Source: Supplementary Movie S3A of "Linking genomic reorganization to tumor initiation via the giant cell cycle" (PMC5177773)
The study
The authors treat human ovarian cancer cell lines overnight (16–18 h) with the microtubule drug paclitaxel (500 nM), return them to regular medium, and follow the surviving, abnormally large polyploid cells for up to 31 days by live imaging, flow cytometry and other methods.

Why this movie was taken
It is one of a set of single-cell time-lapse recordings of treated cells, made to follow chromosomes and microtubules together. It shows Hey cells, starting with one multinucleated giant cell. Red is histone H2B (H2B-mCherry, called H2B-RFP in the supplement), marking chromatin and nuclei; green is α-tubulin-EGFP, marking microtubules and any spindle. Single panel, both channels merged. Recording began on day 19 after treatment. The supplement gives one image every 10 min for 27.3 h in total (the methods give 15 or 30 min intervals for such recordings). No clock is printed. Scale bar 50 µm. The file repeats images (989 frames, about 166 distinct).

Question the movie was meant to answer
What happens to the nuclei, the tubulin and the cell as a whole in a multinucleated giant cell over about a day?

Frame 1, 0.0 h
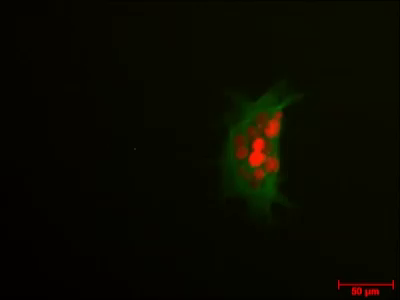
This is a single Hey ovarian cancer cell that survived paclitaxel and, 19 days later, persists as a multinucleated giant. Normally, microtubules form an interphase network, then rebuild into a bipolar spindle that divides replicated chromosomes into two sets. Paclitaxel stabilises microtubules and disrupts that spindle; in other work, arrested cells often slip out of mitosis undivided, and nuclear envelopes re-form around scattered chromosome groups, leaving many unequal nuclei. That is probably this cell's history, although fusion or later rounds of replication without division could contribute.

The cell now looks to be in interphase: H2B marks roughly a dozen separate, rounded nuclei and micronuclei, with no condensed chromosomes or metaphase plate, and α-tubulin fills the cytoplasm without a visible spindle. The cell is still attached and spread, about 130 µm long including tapered, tubulin-containing extensions at both ends. Two touching central nuclei carry far more H2B signal than the others. They may hold more DNA, denser chromatin or more reporter, or lie stacked or in better focus, so brightness alone does not give ploidy.

The recording asks whether these nuclei stay independent, fuse, enter mitosis together or are partitioned into daughters, and whether the cell survives.

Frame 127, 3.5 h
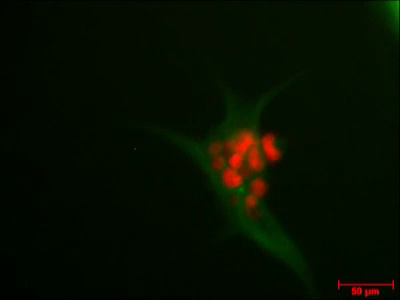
The giant cell remains in interphase and puts its microtubules into changing shape: the compact body draws out several tapered, tubulin-containing arms and now spans over 200 µm. The forked lower protrusion consolidates into one broad process, probably through actin-driven protrusion and adhesion remodelling with microtubules supporting the arms. A small tubulin focus becomes clear beside the largest bright nucleus from about 1.7 h. It is probably a microtubule-organising centre with clustered centrosomes; its own nuclei form no spindle.

Chromatin lying over the giant's margin meanwhile goes through what looks like mitosis. From about 2.3 h a narrow, bright H2B bar sharpens over one large edge nucleus, as a metaphase plate seen edge-on would. At 3.3 h it splits into two parallel masses, and by 3.5 h they have moved apart, one over the upper nuclei and one, curved, just outside, with a faint rounded tubulin halo. This bar-to-two-bars sequence matches anaphase in untreated Hey cells. The rounded nucleus beneath persists, so that nucleus did not divide. H2B signal in the field rises by nearly half within two images, suggesting a separate mitotic cell on top of the giant; in other work, cells entering mitosis reduce their adhesion (PMC10104879). Chromatin from the giant itself is not excluded.

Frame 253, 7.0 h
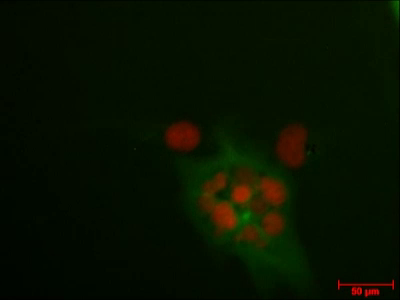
The two chromatin masses re-form interphase nuclei and leave the giant as two separate sister cells. The curved one is clear of the tubulin outline by 4.1 h and the oval one by 4.3 h. Both widen and dim, as decondensing nuclei do in respreading cells, then move independently; the oval one travels roughly 50 µm by 7.0 h, consistent with cell migration.

Their H2B totals are equal to within about 1% at 4.5 h, as a bipolar division should leave them, and unlike a random pair of this giant's unequal nuclei. The giant's own H2B total is slightly higher than at 2.0 h rather than lower, and its nuclei remain, which argues against release of existing nuclei by budding. Little α-tubulin-EGFP surrounds the pair, although a faint extension appears beside the oval nucleus; some cells in the untreated culture also carry H2B with almost no visible tubulin. A weakly labelled mitotic cell that settled on the giant fits best, but where it came from before 2.3 h is not visible.

The giant cell retracts its upper arms and broadens. Its nuclei spread into a loose ring around the tubulin focus, which enlarges and brightens, supporting a shared microtubule-organising centre that probably positions them. There is still no spindle or chromosome condensation in the giant.

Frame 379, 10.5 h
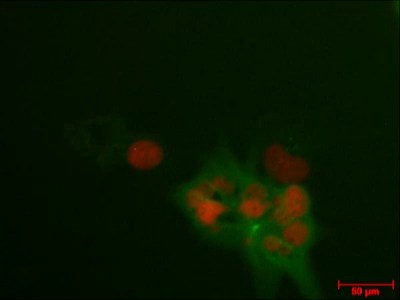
The giant cell is still in interphase, but it is redistributing its nuclei. As the cell body widens sideways, the loose ring of nuclei opens into left, central and right groups, with a small lower pair. The α-tubulin focus persists between them and sends fibres toward the lower process, which now forks. Microtubule motors and cell spreading probably pull the nuclei apart. With no spindle, condensed chromosomes or furrow, this is not division.

From about 8.2 h, a space lacking tubulin grows beside the large left nucleus, whose edge becomes concave and then pointed. The space may be a vacuole or swollen organelle pressing on the nucleus, or simply thin cytoplasm.

The oval nucleus travels away until about 9.3 h, then turns back. Its faint tubulin-containing extension, broad-tipped by 10.5 h, strengthens the case for a separate, weakly labelled, motile cell, though not for its origin. The curved nucleus rotates and ends against the giant cell's edge; contact alone does not show fusion.

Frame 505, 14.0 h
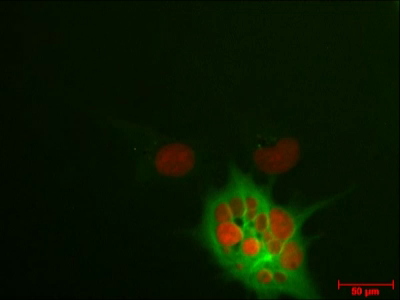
The giant cell pulls itself into a more compact shape without entering mitosis. Its body narrows from about 130 to 95 µm as the left margin retracts, mostly after 12 h, and its nuclei gather back around the tubulin focus; actomyosin contraction with local loss of adhesion probably drives this. Its α-tubulin signal, summed over the cell, rises roughly 1.6-fold and its H2B by about a fifth, while both neighbours' H2B stays level and the background does not brighten. Summed signal depends little on thickness or focus, so the giant is probably accumulating both tagged proteins, through growth, promoter activity or both. Fibres also stand out between nuclei as the focus broadens, where bundling and sharper focus may contribute. Rounded, separate nuclei without condensed H2B or a spindle still indicate interphase.

The large left nucleus loses its point and rounds up by 14.0 h as the neighbouring tubulin-free space shrinks. This reversal favours mechanical deformation by stretching or pressure over nuclear breakdown; smaller gaps, possibly vacuoles, remain centrally.

The curved nucleus rotates and moves clear of the giant cell, so their contact did not lead to fusion. The oval nucleus approaches, trailing its faint extension, consistent with continued migration.

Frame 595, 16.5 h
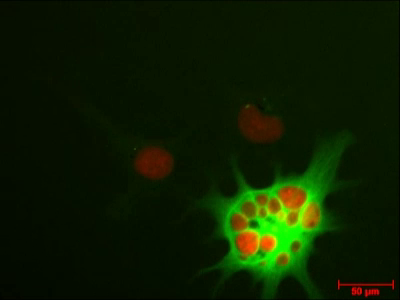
The giant cell keeps contracting while remaining anchored and in interphase. Its nucleus-containing body shrinks to roughly 80 µm across, with concave edges between many tapered arms, as expected when actomyosin tension pulls the margin inward between persistent adhesions. After about 15.6 h one thin extension broadens into a fibre-filled arm about 50 µm long, so the cell is also spreading in a new direction, probably the start of polarised movement.

The nuclei largely keep their order as the ring turns: the two large nuclei on one side shift toward the new arm, and the lower small pair swings around. This coordinated motion suggests that shared microtubules and the contracting cytoplasm carry them together.

The giant's summed α-tubulin signal nearly doubles in these 2.5 h and its H2B rises by more than a quarter, while both neighbours' H2B stays level. Selective accumulation of the tagged proteins fits better than cell thickening or a brighter exposure alone; it does not show that DNA was replicated. The α-tubulin focus grows into a broad, nearly saturated area, which hides whether there are several organising centres. Rounded nuclei without chromosome condensation argue against mitotic rounding.

Both weakly labelled neighbours move away, the curved nucleus by about 30 µm, supporting independent migration.

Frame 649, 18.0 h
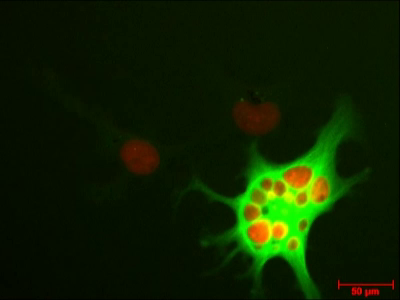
The giant cell now moves as a polarised unit, which supports the earlier guess about its new arm. The arm's tip advances roughly 35 µm, with microtubules aligned along its length, and the nuclei follow by about 15–25 µm, largely keeping their order. The opposite margin draws in, leaving thin, partly branched processes that look like retraction fibres still held by adhesions. Traction at the front and actomyosin contraction at the rear probably drive this, with microtubules stabilising the arm and linking the nuclei. Smaller arms still extend in other directions, so polarity is incomplete.

From about 17.5 h, α-tubulin signal overlaps one micronucleus between the upper nuclei that earlier excluded it. Microtubules crowding over it in a thickening cell are the likeliest cause, consistent with the shrinking tubulin-free gaps. Envelope rupture, known in micronuclei, is possible but unproven. The other nuclei stay intact and interphase-like, with no visible spindle.

The oval nucleus's cell migrates about 14 µm farther away, independently of the giant.

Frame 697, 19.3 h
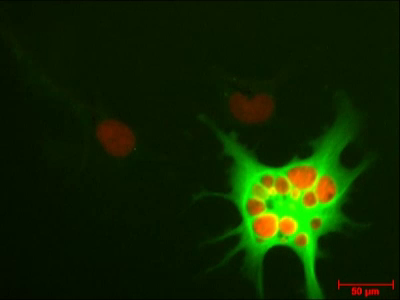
The giant cell loses its short-lived polarity and spreads in competing directions. The earlier leading arm stalls while a short stub on the opposite upper side widens and grows steadily into a tubulin-filled arm, its tip advancing about 50 µm. Smaller processes also form, and the nuclei shift only 4-8 µm, in order. Opposing traction probably cancels out, so shape changes without much net movement. There is still no spindle or chromosome condensation.

From 18.2 h, one rounded nucleus in the upper ring fills evenly with α-tubulin signal and stays that way, while its neighbours still exclude it. Its abrupt onset and intact outline make envelope rupture possible, letting free tubulin in, though overlying microtubules could look the same. The previously overlapped micronucleus shows a clearer H2B centre at 19.2-19.3 h, but α-tubulin signal dips across the whole cell in those two images while the background brightens, so this is probably an imaging change and not loss of tubulin from the micronucleus. Until that dip the giant's tubulin signal was still climbing.

The oval nucleus moves about 28 µm along its faint extension, which now acts as a leading process. The curved nucleus also shifts away, mostly after 19.1 h.

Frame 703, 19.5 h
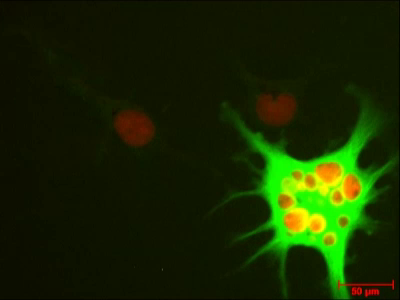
The giant cell stays in interphase and has pulled in slightly rather than migrated. Its nuclei and both neighbouring nuclei all jump roughly 20 µm the same way in one step, which fits a shifted field of view, not shared cell movement. Measured against each other, the giant's nuclei keep their order while the ring narrows by about 6 µm. The skirt of cytoplasm beside one lower process retracts to a thin strand, and the margins between arms become more concave. Actomyosin tension pulling between persistent adhesions probably explains this.

α-Tubulin brightens across the whole cell in the same step, with a changed background, so altered exposure is likelier than sudden microtubule assembly. This signal now tints most nuclei, so it does not mean their envelopes ruptured together. H2B shows no condensation, and no spindle is visible.

The oval nucleus moves about 10 µm relative to the giant, and the curved nucleus rounds and narrows slightly. That is considerable for one ten-minute step, so recording may have paused here.

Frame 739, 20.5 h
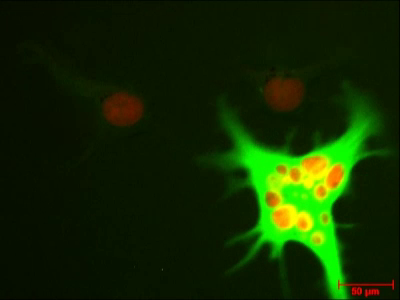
The giant cell recovers directional movement by letting go along one flank, still in interphase. Its nuclei stay nearly in place until about 20.1 h, then move 11–18 µm away from that flank in order, mostly in the last ten-minute step. The neighbours do not jump with them, so this is real cell movement. The flank's short processes collapse and its margin turns concave, while the opposite upper corner broadens into a fan. Adhesions probably failed there, letting stored actomyosin tension recoil the body; the main arms remain extended.

The trailing nuclei move farthest, so the body narrows from about 80 to 70 µm. α-Tubulin signal increasingly covers the small lower nuclei and a dark central gap disappears, as expected if cytoplasm thickens over them. The nucleus already filled with tubulin signal stays so; H2B remains uncondensed, and no spindle is visible.

The oval nucleus travels about 20 µm along its extension. The curved nucleus moves about 16 µm away from the giant and its notch nearly flattens, so that shape is a reversible deformation, not fragmentation.

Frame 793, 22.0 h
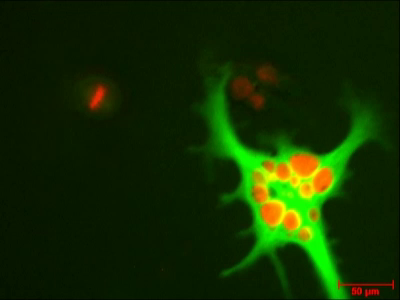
The two sister cells enter mitosis within an hour of each other, about 18 h after the division that separated them, while the giant stays in interphase. In the cell nearer the giant, H2B condenses by 20.8 h and forms a metaphase plate by 21.0 h; the plate turns, begins to split at 21.7 h, and by 21.8 h has become three curved masses set in a triangle. That arrangement favours tripolar anaphase over a few lagging chromosomes, although the poles are not resolved; three unequal rounded nuclei follow by 22.0 h. The farther cell withdraws its extension, rounds up, and goes from clumped chromosomes to a plate by 21.8 h. Its nucleus is about 42 by 35 µm, against roughly 19 by 15 µm in untreated Hey cells, so polyploidy is likely. In heat-stressed cells, polyploidy can lead to multipolar division (PMC6721694), probably through extra centrosomes.

The giant's silence shows it does not share their mitotic trigger, supporting separate cytoplasm. It extends one upper arm about 30 µm, and its nuclei follow by roughly 10 µm. A tubulin-free gap reopens and the tubulin-filled nucleus partly clears, but mainly in one step at 21.7 h, when the giant's tubulin saturation falls as the background rises. An imaging change is therefore likelier than envelope repair, and rupture stays unresolved.

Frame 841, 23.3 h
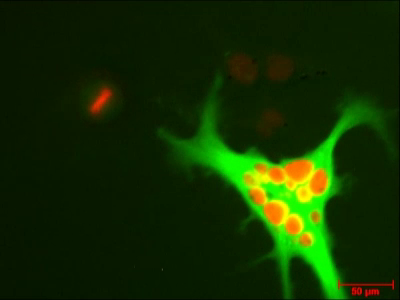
The two neighbours now diverge: one completes mitotic exit while the other stays in metaphase. In the divided cell's progeny, the nuclei widen and their H2B dims, as expected when chromatin decondenses and nuclei flatten in respreading cells. The lowest nucleus moves from about 18 to 55 µm away from the largest, nearly all of it by 22.8 h, and looks lobed, so chromosome groups probably did not gather into one smooth mass. It keeps only about a quarter of the H2B shared among the three, so chromatin was divided unevenly. The other two stay close, then separate slightly, from about 24 to 34 µm; they could share a binucleate daughter or lie in two, since cell borders are unclear. The other neighbour's plate tilts back and forth without splitting for 1.3 h, so its spindle checkpoint may still be delaying anaphase.

The giant remains in interphase. Its upper arm forks as a new branch grows sideways while the older one thins, and a lower process collapses. The upper nuclei follow by about 5–8 µm, mostly after 23.1 h, while lower ones barely move, so traction is skewing the ring rather than carrying it whole.

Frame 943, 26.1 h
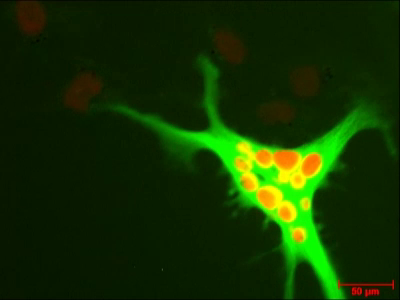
The second neighbour enters anaphase and divides in two, probably once its spindle checkpoint is satisfied, while the giant stays in interphase. Its metaphase plate, still whole at 23.3 h, has split by 23.5 h at right angles to its length, as a bipolar spindle would pull it. The two daughters carry nearly equal H2B, about half their parent's total each, unlike the uneven three-way share in the first neighbour. Their nuclei move to about 47 µm apart by 24.2 h and 84 µm by 26.1 h, widening and dimming as chromatin decondenses and the cells respread. One is deeply notched, so its chromosomes probably re-formed an uneven envelope. In the first neighbour's progeny, the upper pair separates from about 34 to 75 µm, making a shared binucleate daughter unlikely for those two.

The giant's sideways branch extends about 60 µm and thins toward one new daughter; contact is unproven. Its opposite arm broadens, showing aligned microtubules. Most nuclei follow by about 15 µm, leaving short retraction fibres along one flank. One small upper nucleus abruptly gains α-tubulin signal by 24.2 h and keeps it, consistent with rupture or overlying microtubules. H2B stays uncondensed.

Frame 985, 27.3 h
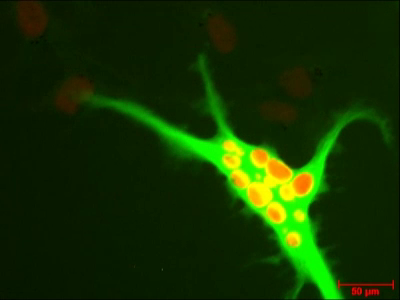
The giant cell ends the recording alive and in interphase, shifting its tension onto one long axis. The nuclei keep their order until 27.1 h, when the margin between the upper arms caves in within one or two images. The nearby large nuclei move about 12–18 µm, and the ring flattens. The opposite upper arm thins into a curved strand while the sideways arm thickens and the lower fork merges. Weakened adhesion in the thinning arm probably let actomyosin tension pull the margin inward.

The central gap closes and α-tubulin signal covers more small nuclei at the same time, favouring thickening cytoplasm over simultaneous envelope ruptures. The sideways arm's tip now overlaps the notched daughter nucleus, making contact likelier, but overlap does not show fusion.

Across the day, this cell's nuclei rearrange and deform but show no clear fusion, mitosis or partition, while its tubulin and H2B reporters accumulate several-fold. The neighbours begin as the two equal products of a division over its margin at 3.3 h, with no fall in the giant's own H2B, so this movie does not support their having budded from its existing nuclei.

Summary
Interphase microtubules help shape a cell and position its nuclei; mitosis requires condensed chromosomes and a spindle. This giant cell, 19 days after paclitaxel, carries about a dozen unequal nuclei, probably left by failed division, and stays in interphase throughout. From 0 to 3.5 h it extends arms, and a tubulin focus, probably a microtubule-organising centre, appears beside a large nucleus. The nuclei spread into a ring by 7 h, separate into groups by 10.5 h, then regather around the focus by 14 h as the cell contracts. The cell then repeatedly extends, retracts and shifts, its nuclei mostly following in order; adhesion and actomyosin tension probably drive this. By 27.3 h it is stretched along one axis.

Over the giant's margin, a bar of condensed chromatin forms from about 2.3 h and splits at 3.3 h into two equal sets, as in metaphase and anaphase. They become two weakly tubulin-labelled, motile cells. One divides at about 21.7 h into three unequal nuclei; the other makes a plate by 21.8 h and divides evenly in two by 23.5 h.

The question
The movie answers partly. For the giant cell the record is clear: its nuclei move, deform and stay mostly separate, and the cell remains alive, attached and undivided (0.0, 10.5, 19.3 and 27.3 h). Its tubulin stays interphase-like while summed tubulin signal rises about sixfold between 4.8 and 19 h and H2B at least threefold by the end; the neighbours' H2B stays nearly level until they divide. No spindle, chromosome condensation or clear nuclear fusion appears in it, although saturated tubulin could hide fine detail. Some small nuclei gain α-tubulin signal, but envelope rupture is unproven, because part of their later clearing coincides with imaging changes.

The neighbours emerge by what looks like bipolar mitosis, not by release of intact nuclei. Their H2B is equal, the giant's does not fall, and little tubulin surrounds them. The authors' supplement describes them as nuclei budding from the giant; a weakly labelled mitotic cell lying on it fits these frames better. An origin in the giant before the recording, or in chromatin hidden above it, cannot be excluded, so their later divisions show that giant-cell progeny divide only if that origin is confirmed.

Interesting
1. The neighbours appear to be sisters from the 3.3 h division: they carry equal H2B and enter mitosis again within an hour of each other, about 18 h later. Confidence is fairly high for that division, moderate for a mother separate from the giant. Confocal stacks from before 2 h and photoconvertible H2B confined to the giant would trace origin.

2. The neighbour that yields three unequal nuclei passes through three curved masses in a triangle, which favours a tripolar spindle over lagging chromosomes. The uneven outcome is clear, the poles unseen. Labelled centrosomes and kinetochores, imaged every minute, would settle this, and single-cell sequencing would show whether chromosomes were shared unequally.

3. The giant accumulates both reporters while the neighbours' H2B barely changes, then roughly halves at the even division. H2B signal therefore need not follow DNA content, so the giant's rise could mean growth, promoter activity or repeated DNA replication without division. Confidence in selective accumulation is high, in its cause low. A FUCCI reporter with EdU labelling would show whether its nuclei replicate, and whether nuclei in one cytoplasm do so together.

